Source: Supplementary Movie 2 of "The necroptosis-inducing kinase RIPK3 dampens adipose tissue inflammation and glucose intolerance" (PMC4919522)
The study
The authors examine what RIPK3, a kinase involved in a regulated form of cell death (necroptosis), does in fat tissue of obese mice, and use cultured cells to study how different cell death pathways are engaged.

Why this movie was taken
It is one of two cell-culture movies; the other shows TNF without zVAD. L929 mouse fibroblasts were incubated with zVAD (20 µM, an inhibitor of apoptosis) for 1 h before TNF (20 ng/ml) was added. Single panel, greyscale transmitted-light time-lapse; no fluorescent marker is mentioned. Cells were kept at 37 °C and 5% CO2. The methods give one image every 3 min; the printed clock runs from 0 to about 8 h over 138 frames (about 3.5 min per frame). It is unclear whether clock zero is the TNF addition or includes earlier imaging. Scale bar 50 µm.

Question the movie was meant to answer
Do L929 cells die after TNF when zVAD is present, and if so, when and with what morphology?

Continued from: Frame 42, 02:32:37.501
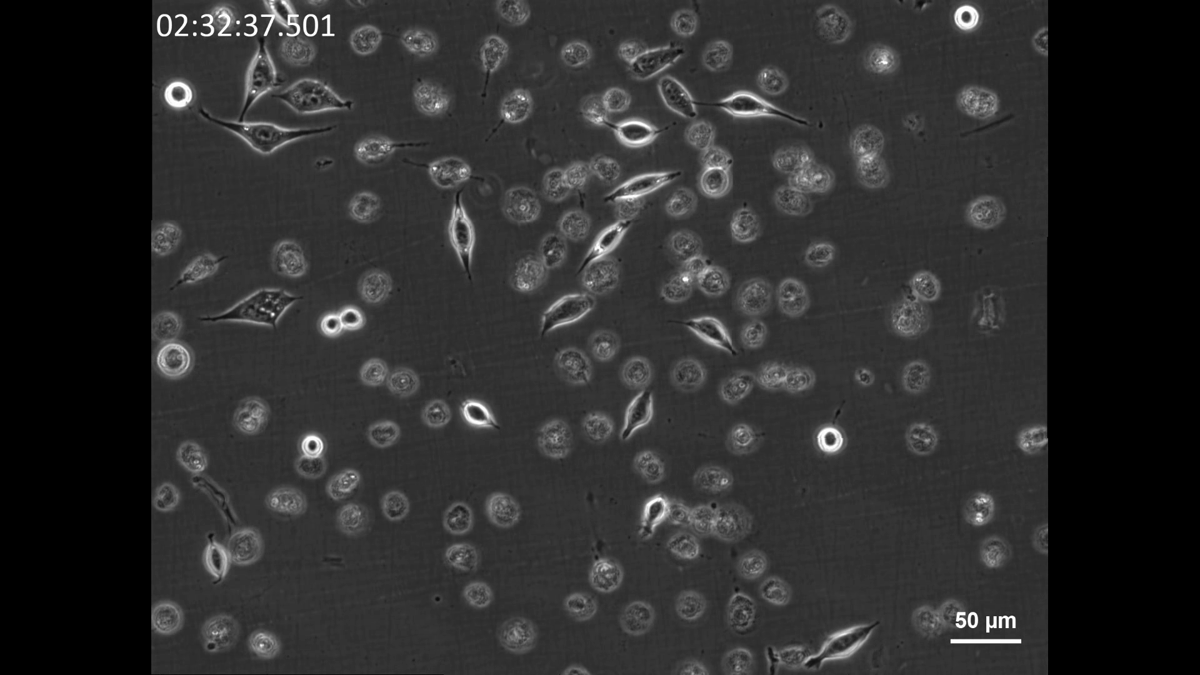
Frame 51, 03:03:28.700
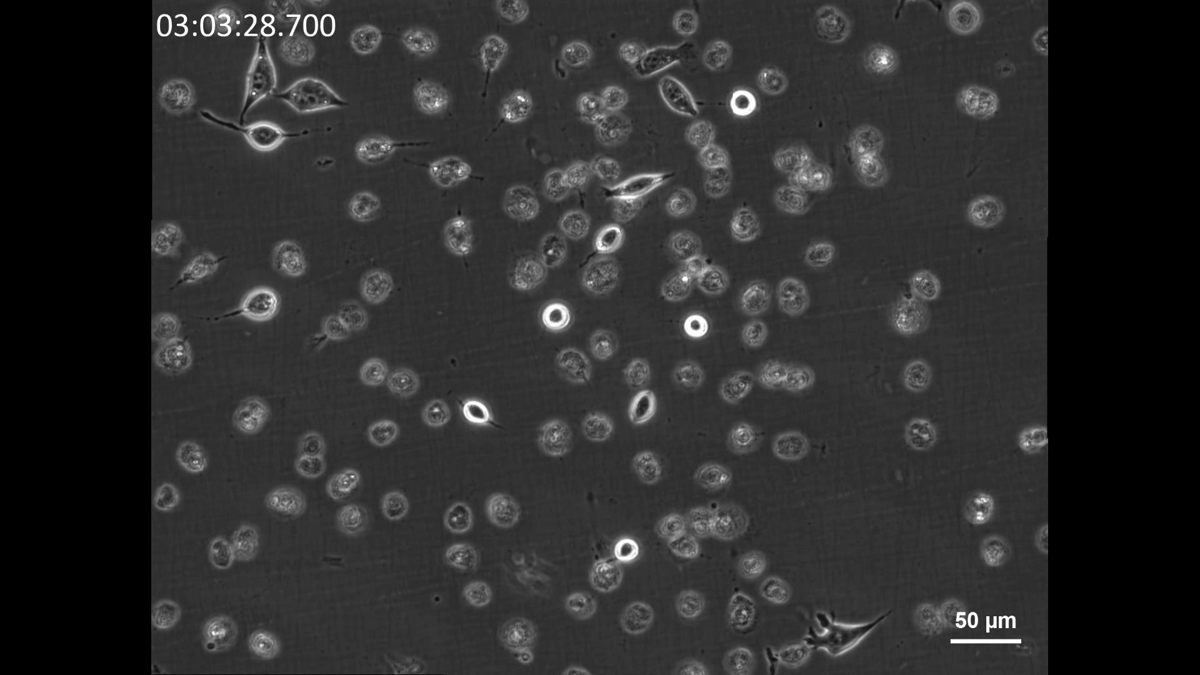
The fibroblasts are now dying in a slow tail: about a dozen become ghosts in 31 minutes, fewer than before, as the intact pool shrinks to mostly slower responders. The upper of the two touching cells at the left follows its likely sister by 156 minutes, seven minutes later. The two left-hand daughters, still refractile at 159 minutes, fade to thin rings at 163 and are both ghosts by 166, so finishing cytokinesis did not save them. Such close timing fits sisters inheriting similar levels of the death machinery, though two pairs cannot show that. An upper-left spindle still elongated at 163 minutes is a ringed sphere by 170 and a ghost by 173, so a late cell can end as fast as an early one; in that cell the delay lies upstream of rupture.

Most remaining spindles are now retracting, several into bright ovals or spheres, probably the next to lyse. One beside a ghost cluster first re-extends by 163–170 minutes, then collapses into a sphere by 183, suggesting early retraction is reversible. A few resist: two upper-left cells stay attached, and one at the lower right spreads with ruffled edges.

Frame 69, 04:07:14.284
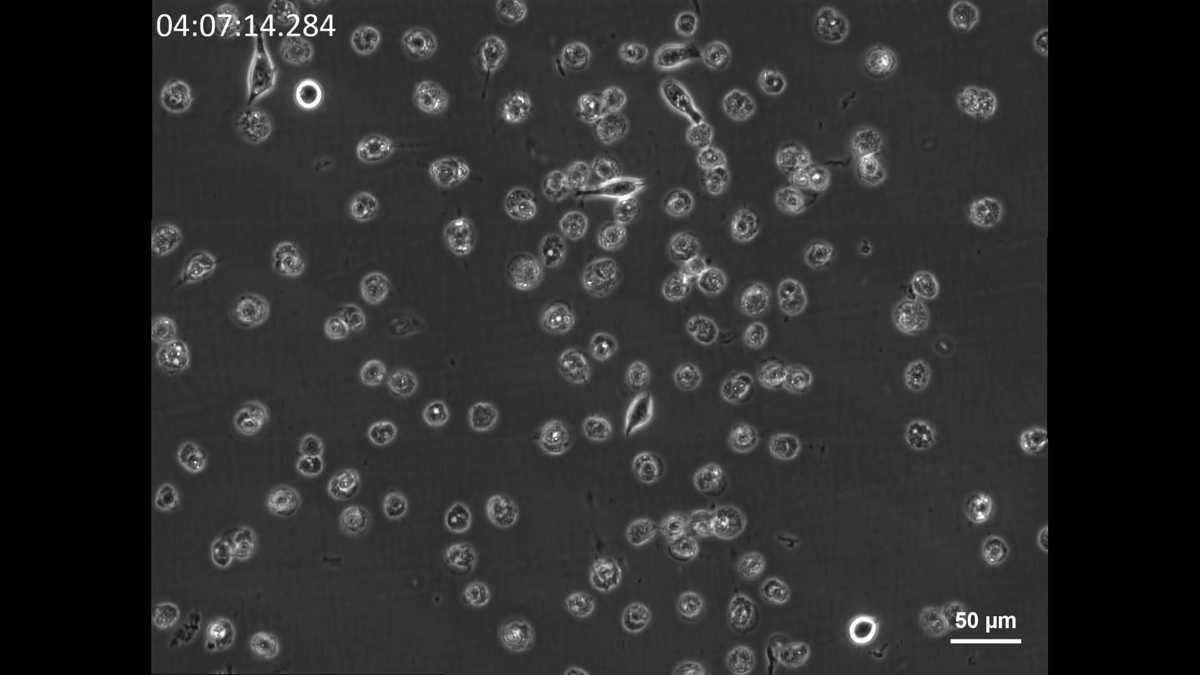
The fibroblasts are nearing the end of the slow tail: about eight more lyse in 64 minutes, leaving roughly five attached spindles and two bright spheres among persistent ghosts. The central oval, the bright sphere below it and the tethered cell at the left are ghosts by 193 minutes. Another central sphere is already pale and double-ringed at 204, still ringed at 217 and granular by 227. Not every late cell therefore ends quickly; slower permeabilisation, perhaps from lower MLKL activity or membrane repair, could explain this.

Two of the three cells I called resistant now round up: the upper-left polygon by 227 minutes and the lower-right cell by 247, after retracting from its ruffled spread. Their survival was probably delay rather than immunity. A central oval instead re-extends into a spindle and holds, again showing that retraction can reverse. The ghosts' sharper granules appear everywhere together, suggesting refocusing, and no clear apoptotic fragmentation is visible.

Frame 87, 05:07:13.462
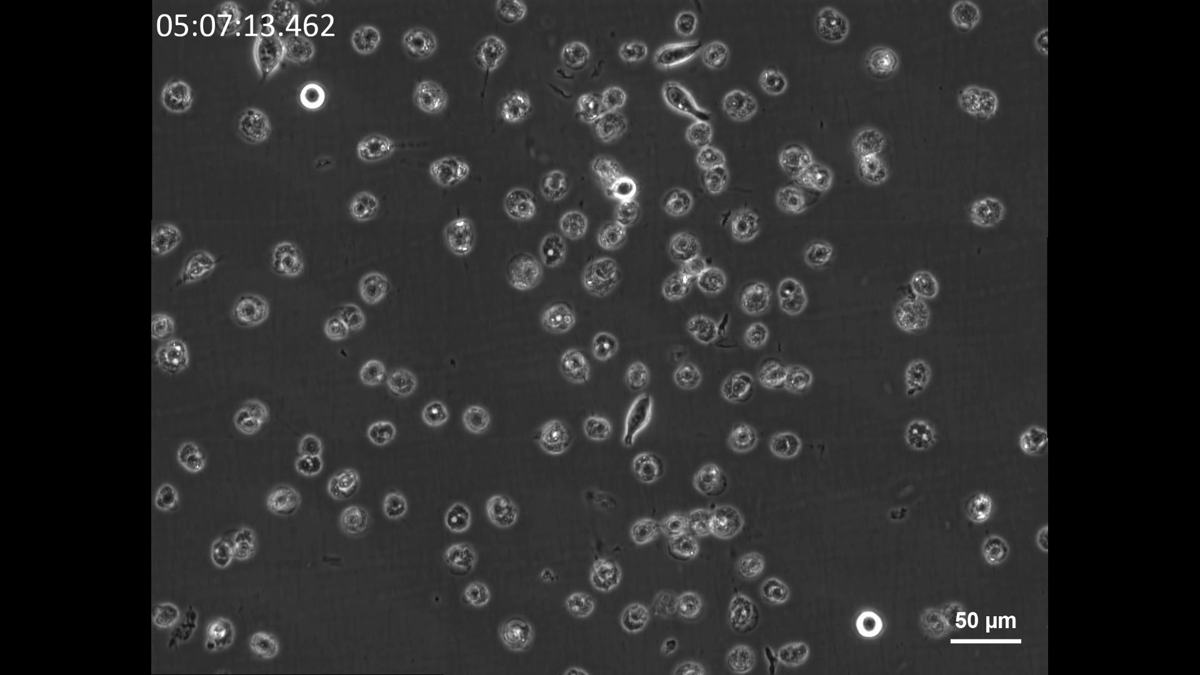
Lysis has essentially stalled: I see no new ghost in this hour, against about eight in the previous one. The seven survivors are probably a tail of cells with low TNF receptor, RIPK3 or MLKL activity, or with effective membrane repair, though the movie cannot separate these.

They are stressed but still functional. The central spindle collapses into a bright sphere by 267 minutes, re-extends gradually over the next 30, then rounds again by 307. Such cycling requires working actin and adhesions, and re-spreading without dividing argues against mitosis for the first rounding. The upper-left spindle shortens and reshapes, while the two upper-centre cells and the lower-central one stay attached.

Both cells that had rounded earlier remain compact, bright spheres for at least an hour, neither dividing nor swelling. Rounding can therefore be a long-held state with the membrane still intact, and it does not by itself show that rupture is near; whether these two are delayed or spared is open. The ghosts persist as intact remnants.

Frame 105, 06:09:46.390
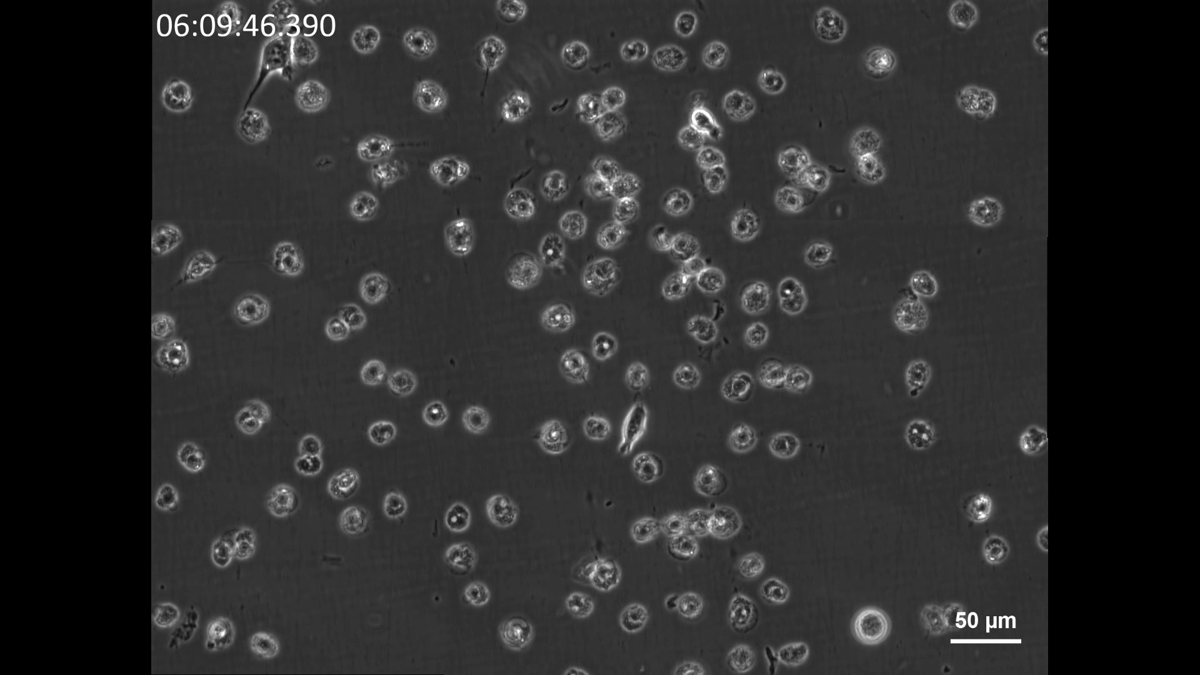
The fibroblasts resume lysing, so the last hour was a pause rather than an end. Three of the seven survivors become ghosts between about 337 and 347 minutes: the upper-left sphere, the central sphere and the upper-centre spindle, which had shortened to an oval by 327 and a ringed sphere by 337. They are far apart, so their near-coincidence may be chance. The lower-right sphere, compact through 360 minutes, is now an enlarged, paler double ring, probably swelling before rupture.

For the upper-left sphere, survival was therefore delay, and the lower-right one seems to be following. Each stayed refractile for roughly two hours after rounding, so rounded cells can hold their membranes for long periods, perhaps through repair or low MLKL activity, and then fail within minutes.

Three cells keep adhesions: the upper-left spindle extends a long process, the lower-central one stays elongated, and the second upper-centre cell rounds by 347–360 minutes, then partly re-elongates. No clear apoptotic fragmentation appears.

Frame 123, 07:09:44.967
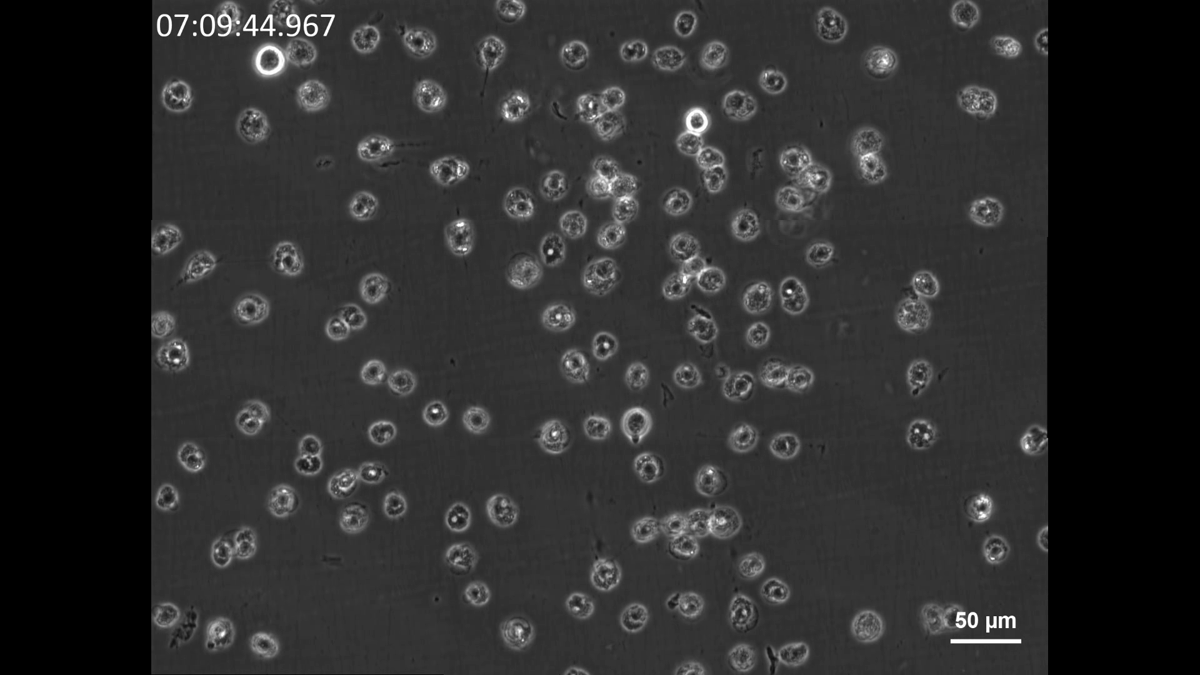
The last three attached fibroblasts have now pulled in, so no spread cell remains. The upper-left spindle keeps its long process until about 410 minutes but is a bright sphere by 420. The upper-centre cell rounds by 410. Both remain refractile at 430, so their membranes probably still hold; mitotic rounding is possible, though neither divides. Earlier cells recovered from such rounding, so lysis is likely but not certain.

The lower-central cell broadens and puts out a side protrusion around 390 minutes, re-elongates, then within ten minutes after 420 becomes a swollen, ringed body with a short residual tail. This fits the prelytic stage, with water entering as ion balance fails, probably through MLKL pores. The lower-right sphere completes that sequence, from double ring to granular ghost by 380 minutes, supporting my reading that it was about to rupture.

A few ghosts shift or disappear while others turn up elsewhere, probably detached remnants drifting rather than new deaths. Most remain single bodies, without clear apoptotic fragmentation.

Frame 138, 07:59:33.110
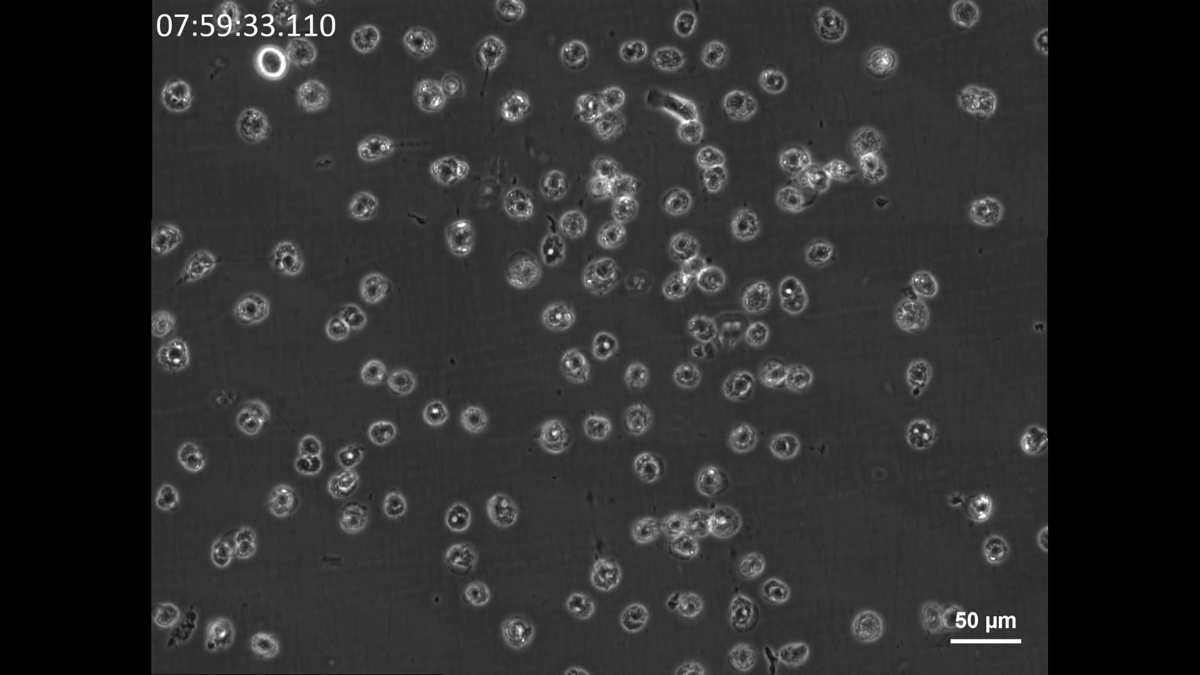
The two remaining fibroblasts are still functional at 8 h, while the lower-central cell has finished lysing: its ringed body is a granular ghost by 437 minutes, confirming that it was prelytic.

The upper-left sphere was mitotic after all, so I was too quick to read its rounding as probable prelysis. It elongates and pinches by 446 minutes and forms two bright lobes by 456, but they merge by 470 and are one large refractile oval at 480. Furrow regression is likely, perhaps because rising internal pressure or weak cortical tension undoes cytokinesis, as in earlier doublets that then lysed; overlapping daughters are less likely. The upper-centre sphere begins to open by 463 minutes and re-spreads into a spindle without dividing, which needs working actin, adhesions and an intact membrane.

Overall, nearly all cells died, mostly between about 80 and 150 minutes, by swelling and losing contrast without clear apoptotic fragmentation. This fits necroptosis, though shape cannot prove RIPK3–MLKL involvement.

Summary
L929 fibroblasts carry TNF receptor 1. In other work, its death complex activates caspase-8; when caspases are blocked, RIPK3 can instead phosphorylate MLKL, which permeabilises the plasma membrane. For the first hour the cells stay intact: they crawl, round and re-spread, and at least one completes cleavage by about 47 minutes. The first cells lose their phase contrast between about 71 and 81 minutes. Lysis then accelerates, peaks at a little over two cells per minute around 105–115 minutes, and slows as the sensitive cells run out: half of about 120 followed cells are ghosts by roughly two hours. A typical cell retracts, narrows and brightens, becomes a ringed, often enlarged sphere, and within minutes turns into a pale, granular ghost, probably as water enters and cytosol leaks out. Neighbours fail at different times, so each cell seems to cross its own threshold, as proposed for MLKL build-up at the membrane (PMC11555701). Seven survive at 4 h. After a pause, lysis resumes between about 337 and 437 minutes, leaving two refractile cells at 8 h.

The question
Yes: nearly all the cells die, about three quarters of them between 80 and 150 minutes on the printed clock. The delay after TNF is uncertain because clock zero is undefined. Both wells share the clock and a pause at 26–37 minutes, after which both fields have shifted; the dish was probably disturbed, possibly for TNF addition. Ringed swelling, abrupt contrast loss and persistent single bodies, without clear apoptotic fragmentation, indicate lytic death consistent with necroptosis. In the companion movie with TNF alone, scattered cells turn into similar ghosts from about 90 minutes, but most are still intact at 2 h 32 and dozens at 8 h. Adding zVAD thus goes with much faster and more complete killing of the same appearance, as reported for L929 cells (PMC3920604), though one field each, of different density, is a limited comparison. It cannot establish RIPK3–MLKL involvement or exclude death from zVAD alone, which is known in L929 (PMC3994006). Untreated and zVAD-only cells, inhibitors or knockouts, and membrane-permeability and phospho-MLKL markers are needed.

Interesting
First, rounding is separable from rupture. The central cell rounded by 267 minutes, re-spread, rounded again and lysed by 347; an upper-centre cell re-spread late without dividing; two others stayed round for about two hours before lysing. Retraction may be a reversible stress stage before commitment, perhaps prolonged by ESCRT-III repair, which delays necroptosis in other work (PMC9622947). I am confident of the reversal, not its cause. Imaging phospho-MLKL, calcium and dye entry, with ESCRT-III depleted, would test this.

Second, dividing cells re-merge. Four doublets became single swollen bodies just before lysing, between about 81 and 108 minutes, and the upper-left survivor merged from 470 without lysing. Daughters stay joined by a bridge until abscission, and loss of myosin activity can make that bridge regress (PMC9730121), so swelling or weak cortical tension may reopen it. I am fairly confident of the merging, less of its cause. Nuclear and myosin reporters, with a RIPK3 inhibitor or MLKL loss, would test it.

Third, death times vary by hours, yet two pairs of likely sisters that stayed separate each failed close together: one at 149 and 156 minutes, the other both by 166. Inherited RIPK3 or MLKL levels might set the delay. This is speculative, because I followed few pairs and contact could also matter. Lineage tracking with tagged proteins could compare sisters with unrelated neighbours.

